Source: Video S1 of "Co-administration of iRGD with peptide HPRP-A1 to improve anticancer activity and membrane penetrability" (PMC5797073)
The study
The authors treat cultured A549 human non-small cell lung cancer cells, cell spheroids and mouse xenografts with HPRP-A1, alone or together with iRGD, and test how the peptide acts on cells and how far it gets into them.

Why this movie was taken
It is one of four live recordings of A549 monolayers given FITC-labeled HPRP-A1 at 8 or 16 µM, with or without 64 µM iRGD. This one is 8 µM HPRP-A1 alone, without iRGD (some passages of the paper's text give the two doses as 4 and 8 µM). Blue is Hoechst 33258 (nuclei); green is the FITC-labeled peptide. Single panel, laser scanning confocal microscope, one image every 10 s for about 10 min. The peptide was added in medium after the first two scans. The file has 60 frames, although the legend says 600 images. No clock or scale bar is described.

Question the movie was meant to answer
Does the green peptide signal in or on the cells change after the peptide is added, and if so when, where and in which cells?

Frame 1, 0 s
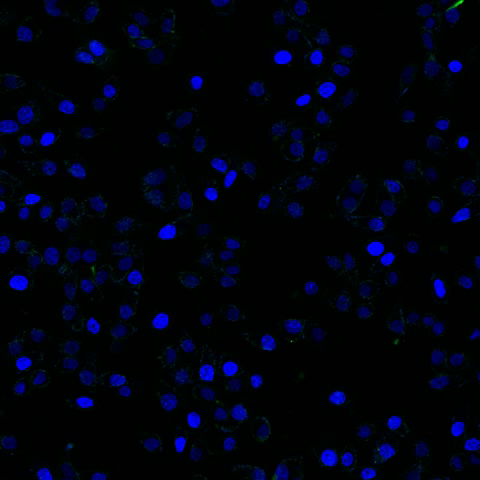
These are A549 lung carcinoma cells growing as a sparse adherent layer, singly and in loose clusters with bare substrate between them. Each cell's plasma membrane is the barrier under test. HPRP-A1 is a 15-residue, cationic peptide that folds into an amphipathic helix in hydrophobic surroundings (PMC4583266). In other work, such peptides are drawn to anionic surface lipids and glycans, insert their hydrophobic face and, once enough has accumulated, permeabilise the bilayer; some also enter by endocytosis. The FITC tag should therefore separate surface binding (a rim), endosomal uptake (puncta) and membrane failure (diffuse filling of cytoplasm and perhaps nucleus). iRGD, which engages αv integrins and neuropilin-1, is absent, so entry depends on HPRP-A1 alone.

The cells are nominally at baseline, as peptide is said to come only after the second scan. Hoechst marks mostly smooth, oval, intact nuclei. Some are much brighter and more compact, probably reflecting differences in DNA content, chromatin compaction or focal height; a few could be dying cells, but Hoechst enters living cells too, so brightness alone does not show damage. Faint dotted signal outlines many nuclei and cell edges in the FITC channel, probably autofluorescence or Hoechst bleed-through. A few compact sites are brighter: a speck beside one nucleus of an upper-left pair, a patch between clustered cells on the left, and small anucleate bodies. These could be sticky debris, but early peptide is possible, because in the companion 16 µM recording a few cells are already ringed by the second scan, so the stated addition time may not hold.

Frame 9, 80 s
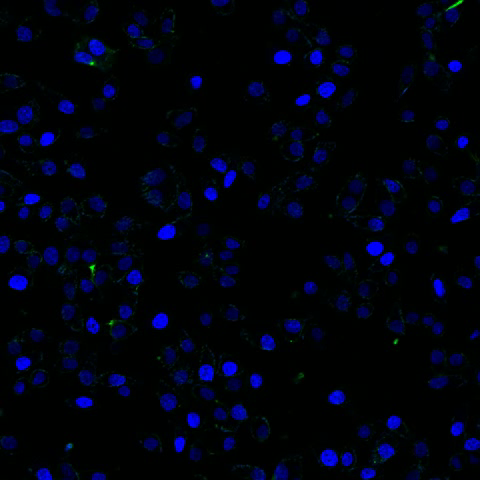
FITC-HPRP-A1 is collecting at a few sites, while most cells still exclude it. The paired nuclei near the upper left belong to the cell or cells that go furthest: the speck present beside the lower nucleus at 0 s is already clearly brighter by 10 s, strengthens in nearly every scan until about 50 s and then widens, with no step at the stated addition. Peptide was therefore probably already arriving during the first scans. By 80 s a weak haze is thickening in the surrounding cytoplasm. Growth from one spot, with haze rather than new puncta, fits peptide crossing a locally weakened membrane better than endocytosis, although surface-bound peptide above or below the nuclei could look similar. In other work, ATP depletion did not reduce HPRP-A1 uptake in HeLa cells, which also argues against endocytosis (PMC4583266). Both nuclei keep their shape and Hoechst signal.

Peptide also builds up in the patch between clustered cells on the left, from about 60 s at the edge of a cell below it, and on small anucleate bodies, probably debris or membrane fragments with exposed anionic lipid. Elsewhere the faint perinuclear specks barely change, so membrane susceptibility clearly differs between cells.

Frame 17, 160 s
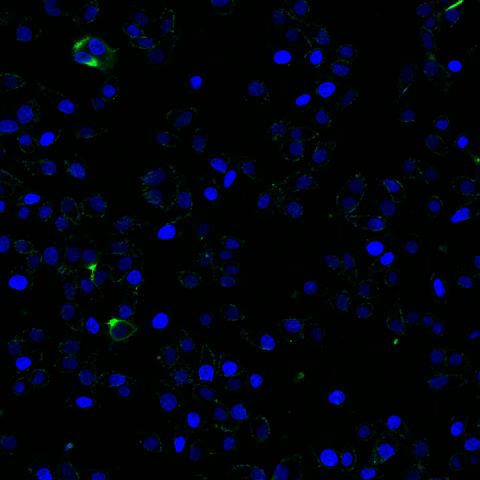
HPRP-A1 is now coating a second cell. In the lower-left cell that had only an edge patch, peptide extends around the margin from that side, outlines nearly the whole cell by about 100-110 s, then brightens to 160 s. Its interior stays much darker, so surface binding dominates, but the barrier is probably already weakening: the nucleus has widened by about a sixth since 80 s and dimmed in Hoechst, and a faint lobe begins to bulge from the margin opposite the patch by about 140-160 s. Ions and water may therefore be entering before peptide does in bulk. Spread from one site suggests cooperative binding, perhaps helped by local loss of lipid asymmetry that exposes anionic phosphatidylserine; peptide diffusing along the membrane is another possibility.

The upper-left pair keeps loading, most strongly in two patches on opposite sides of the nuclei. Both nuclei remain largely free of FITC, although a peptide this small should pass nuclear pores. Most of it is therefore probably held on plasma or internal membranes rather than free in the cytosol, which weakens the earlier case for simple diffuse filling.

The patch between clustered cells grows slightly, a spot at the right edge brightens, and a new foothold appears from about 130-140 s at the tip of an elongated central cell. Most other cells remain unchanged, with no obvious nuclear collapse.

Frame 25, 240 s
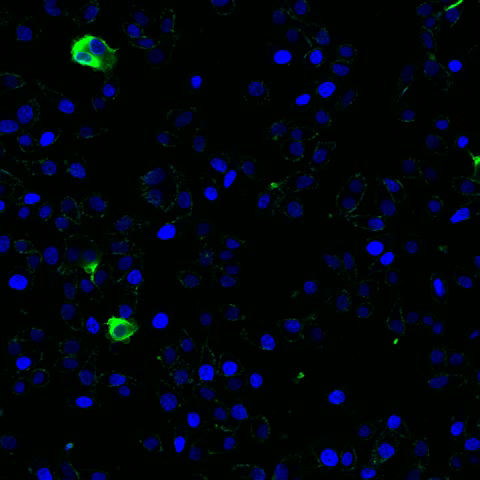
HPRP-A1 now appears to breach the lower-left cell. Its rim-bound stage gives way to interior filling: peptide spreads inward from the heavily loaded side from about 190 s, and by 240 s fills most of the cytoplasm. The first rounded bleb on its margin is recognisable by 170-180 s, before that filling, and more swell from about 210 s. The nucleus does not shrink: it becomes rounder and larger, reaching roughly a third above its 80 s size by about 220 s, while Hoechst stays dim and FITC rises over it. Surface accumulation followed by rapid, diffuse entry fits threshold permeabilisation better than endocytosis. Nuclear and membrane swelling together suggest ion and water influx, with membrane detaching from the actin cortex to form the blebs; calcium entry could contribute.

The upper-left pair also fills further, small blebs begin to bud from its margin near 240 s, and its lower nucleus gains signal, so nuclear exclusion is weakening, although peptide above or below that nucleus could contribute. Both of its nuclei have widened too.

The patch between clustered cells gains a bleb-like outline and a haze toward the cell above, suggesting that a living cell's membrane is involved. Peptide also builds up at the right edge and at the elongated cell's tip, while most cells remain unfilled.

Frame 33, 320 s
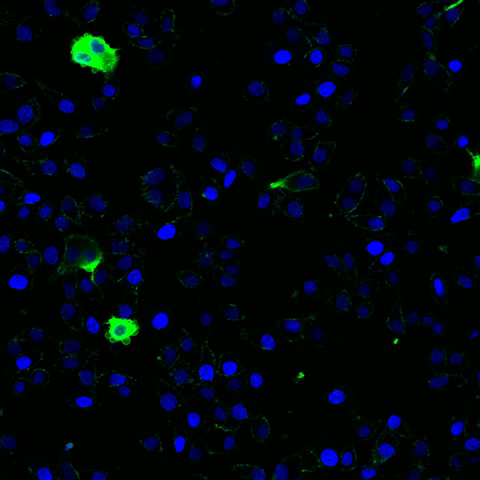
HPRP-A1 is recruiting more cells through the same route: a local foothold, then spread over one cell's surface. The elongated central cell's marginal spot extends along its outline from about 270-280 s, and by 320 s faint signal also veils its interior, still strongest at the original end. The left patch likewise spreads over the cell or touching pair above it, with one continuous outline around two nuclei from about 280-290 s. That makes the patch probably part of this cell's own membrane, not just sticky material between cells, and fits one binucleate cell. Touching neighbours stay dark, so each cell's membrane state seems to matter more than peptide supply.

The upper-left pair is almost filled, with one lobe still granular, blebs budding from its margin and FITC rising over both nuclei, consistent with advancing permeabilisation. The lower-left cell's blebs enlarge, probably as its cortex fails to restrain the membrane; its nucleus stays swollen and its Hoechst signal starts to recover. In other work, Hoechst 33258 uptake rises with cytosolic calcium (PMC7948979), so extra dye entering through a leaky membrane is one possible cause.

Peptide spreads further at the right edge, and tiny spots appear beside a central nucleus around 310 s and at lower right between about 300 and 320 s, perhaps further footholds. Most cells still exclude peptide.

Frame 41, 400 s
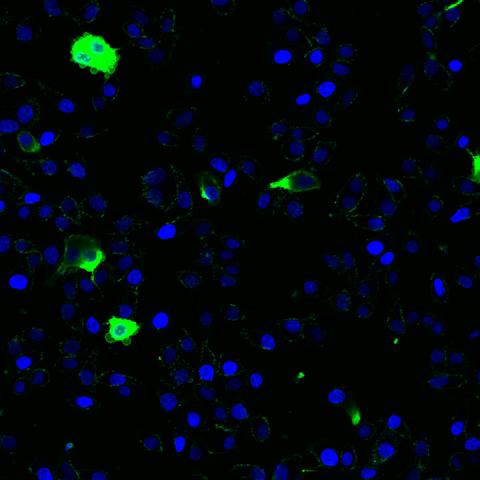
HPRP-A1 takes hold of three more cells, so susceptible membranes are giving way at staggered times rather than together. The tiny spot beside the central nucleus was indeed a foothold: a small bleb-like ring forms there by 350 s, the site then brightens into a patch, and fainter peptide spreads over the cell body. Blebbing this early, before the cell has filled, repeats the lower-left cell's order and suggests local membrane damage or detachment from the cortex at the binding site. A left-hand cell gains an edge patch and outline from about 370 s. At lower right, the spot first seen near 320 s grows into a streak toward a nearby nucleus, probably along that cell's process.

The earlier recruits load further. In the elongated cell, dense peptide advances from the tip toward the nucleus behind a fairly sharp front, while its rim brightens ahead of that front and a faint bleb starts on its margin. The upper-left pair's blebs swell, while the lower-left cell now has fewer, larger ones, perhaps through fusion or retraction. Its nucleus has brightened in Hoechst by roughly 40% since 320 s although FITC over it changes much less, consistent with more dye entering or binding. Most cells still exclude peptide, including neighbours of loaded cells; a difference in each cell's binding threshold or chance nucleation could explain this.

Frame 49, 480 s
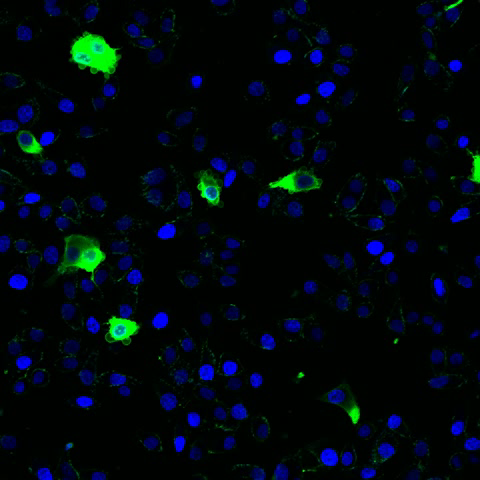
HPRP-A1 is now moving already-seeded cells from local binding to whole-cell loading. The central cell with the early bleb ring changes fastest: peptide spreads from its patch, blebs multiply from about 430 s, and by 480 s its cytoplasm is bright and its nucleus FITC-tinged, repeating the lower-left cell's sequence. At lower right, peptide advances from the tip of the process until the cell around the nucleus is faintly loaded, confirming that the streak was part of that cell. Its nucleus still excludes FITC yet loses about 30% of its peak Hoechst signal and widens slightly, so this cell is probably already disturbed before peptide enters its nucleus; swelling, dye loss or a focal shift could explain the dimming.

The left-hand and elongated cells brighten strongly through the cytoplasm while their nuclei stay darker, so nuclear entry lags behind loading, probably because internal membranes bind peptide first. The elongated cell nevertheless raises several thin-walled blebs by 480 s; the left-hand cell shows none clearly, only fine strands between it and a neighbour. In the left pair, mainly the nucleus nearest the original patch gains FITC, so permeabilisation is uneven, either between two cells or along a gradient.

FITC in the two earliest-filled sites barely changes, though saturation could hide further uptake. A new small spot appears beside a nucleus near the right edge from about 430-450 s, probably another foothold. Most cells still exclude peptide.

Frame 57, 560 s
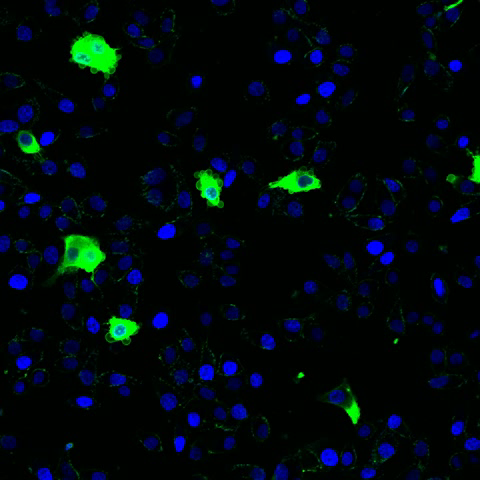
HPRP-A1 is completing entry into cells it has already seized, and one new cell is joining them. In the left pair, the dimmer half brightens steadily through this interval until the cytoplasm around both nuclei is nearly even, although the farther nucleus still excludes more FITC. This catch-up inside one outline favours a gradient across one binucleate cell, or spread into a closely joined neighbour.

The central blebbing cell saturates while rounded blebs crowd and enlarge around its margin, as expected if its cortex no longer restrains the membrane. The left-hand and elongated cells now show FITC over their nuclei. The elongated cell keeps several blebs, whereas the left-hand cell has at most faint lobes, so prominent blebbing is not required for this stage. At lower right, loading remains strongest in the process and advances slowly toward the nucleus, and a second bright spot appears on the margin beside that nucleus by 560 s.

Near the right edge, the spot seen at 480 s swells into a bleb-like ring by about 520 s, and by 560 s a faint haze extends from it toward the neighbouring nucleus, repeating the bleb-first onset of the central cell. The earliest-filled cells look stable in FITC, but the lower-left nucleus keeps gaining Hoechst. Most cells still exclude peptide, so 8 µM probably exceeds the threshold of only a susceptible minority within this time.

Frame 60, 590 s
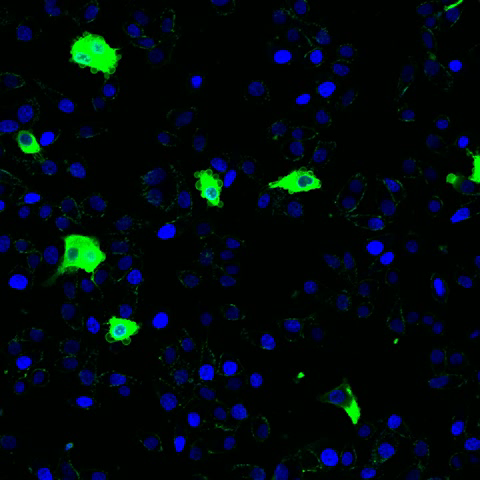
HPRP-A1 is still recruiting slowly as the recording ends. Near the right edge, the bleb-like ring fills and brightens, and peptide spreads from it as a stronger haze up to the near side of the adjacent nucleus, which itself stays almost free of FITC. The ring is therefore probably a foothold on that nucleus's cell, though an extension of the loaded edge cell remains possible.

In the lower-right cell, the strong signal creeps from the process toward the nucleus and the second marginal spot brightens; that nucleus still excludes FITC but has only about half the peak Hoechst signal it had before loading. The left pair's cytoplasm evens out a little more. The blebbed cells keep their shape and Hoechst-positive nuclei. Nuclear Hoechst has changed in both directions among them: the lower-left nucleus is now more than twice as bright as before loading, while the upper-left pair's are dimmer, and unloaded nuclei are nearly constant. The loaded cells have probably lost their barrier without lysing completely, but FITC entry alone does not prove death.

Most cells retain only faint dotted margins, barely brighter than at the start, and dark interiors. At 8 µM without iRGD, binding, entry and blebbing have thus progressed asynchronously in a small minority; a later response in other cells cannot be excluded.

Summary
HPRP-A1 is a cationic amphipathic peptide expected to bind anionic membrane and disrupt it above a local threshold. Here it loaded A549 cells one at a time. FITC rose first at a speck in an upper-left pair, visible at 0 s and growing with no step at the stated addition, so peptide was probably arriving during the first scans. A lower-left cell showed the clearest sequence: edge patch by 80 s, rim by about 110 s, a swelling nucleus and first bleb by 160-180 s, then filled cytoplasm and a FITC-tinged, enlarged nucleus by 240 s. The left pair and elongated central cell were spreading peptide by 320 s; three more cells were seeded by 400 s and loaded by 480 s, the lower-right one only partly. A cell near the right edge gained a foothold at about 430-450 s and was loading by 590 s. This focal start, directional spread and diffuse filling fit local membrane failure better than endocytosis, as does other work in which ATP depletion did not reduce HPRP-A1 uptake in HeLa cells (PMC4583266). Nuclear swelling and changing Hoechst signal also suggest lost barrier function, though no dedicated permeability marker confirms it. Blebbed cells kept Hoechst-positive nuclei, so the movie shows probable barrier loss, not complete lysis or proven death.

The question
Yes, peptide signal changes, but strongly in only about nine sites (single cells or pairs) among roughly 170 nuclei. It starts as edge patches, spreads over the surface, fills the cytoplasm and, in most loaded cells, later appears over the nucleus. Local accumulation is under way from the first scans and the first strong cell-wide change comes by 80-160 s; further cells follow through 590 s, as the 160, 320, 480 and 590 s frames show. Most cells keep only faint dotted margins, barely brighter than at the start. The movie answers when, where and in which cells clearly for strong loading, but only partly for weak binding, bound versus internal peptide and nuclear entry, because early specks, saturation and a single optical plane limit interpretation; it also lacks a clear pre-peptide baseline. Alone it cannot show iRGD's effect or dose dependence; in the companion 16 µM recording without iRGD, more than half of the nuclei end up in brightly loaded cells, which fits a threshold.

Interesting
First, loaded cells often touch dark neighbours, and none of the nuclei in strongly loaded cells was among the brightest tenth for Hoechst at the start. Susceptibility may reflect each cell's surface lipids, glycans or prior damage. I am confident of the pattern, not its cause; annexin V, a viability dye and a cell-cycle reporter imaged before peptide could test it.

Second, peptide often enters from one edge or process tip, most clearly in the elongated and lower-right cells, and advances as a front. Exposed phosphatidylserine or a weak cortex may create an entry site. Confidence is moderate; lipid and actin reporters, with photobleaching of the FITC patch, could separate new binding from diffusion along the membrane.

Third, blebbing and nuclear swelling can precede bulk loading: blebs appear before filling in the lower-left, central and right-edge cells, yet the left-hand cell loads with at most faint lobes. Nuclear Hoechst then rises in the lower-left cell but falls in the upper-left and lower-right ones, without a matching change in unloaded cells. Osmotic swelling, dye entry or loss and focal shift could all contribute. Confidence is moderate for the order, low for the cause; imaging calcium, actin and propidium iodide in three dimensions, with calcium removal or myosin inhibition, could test this.

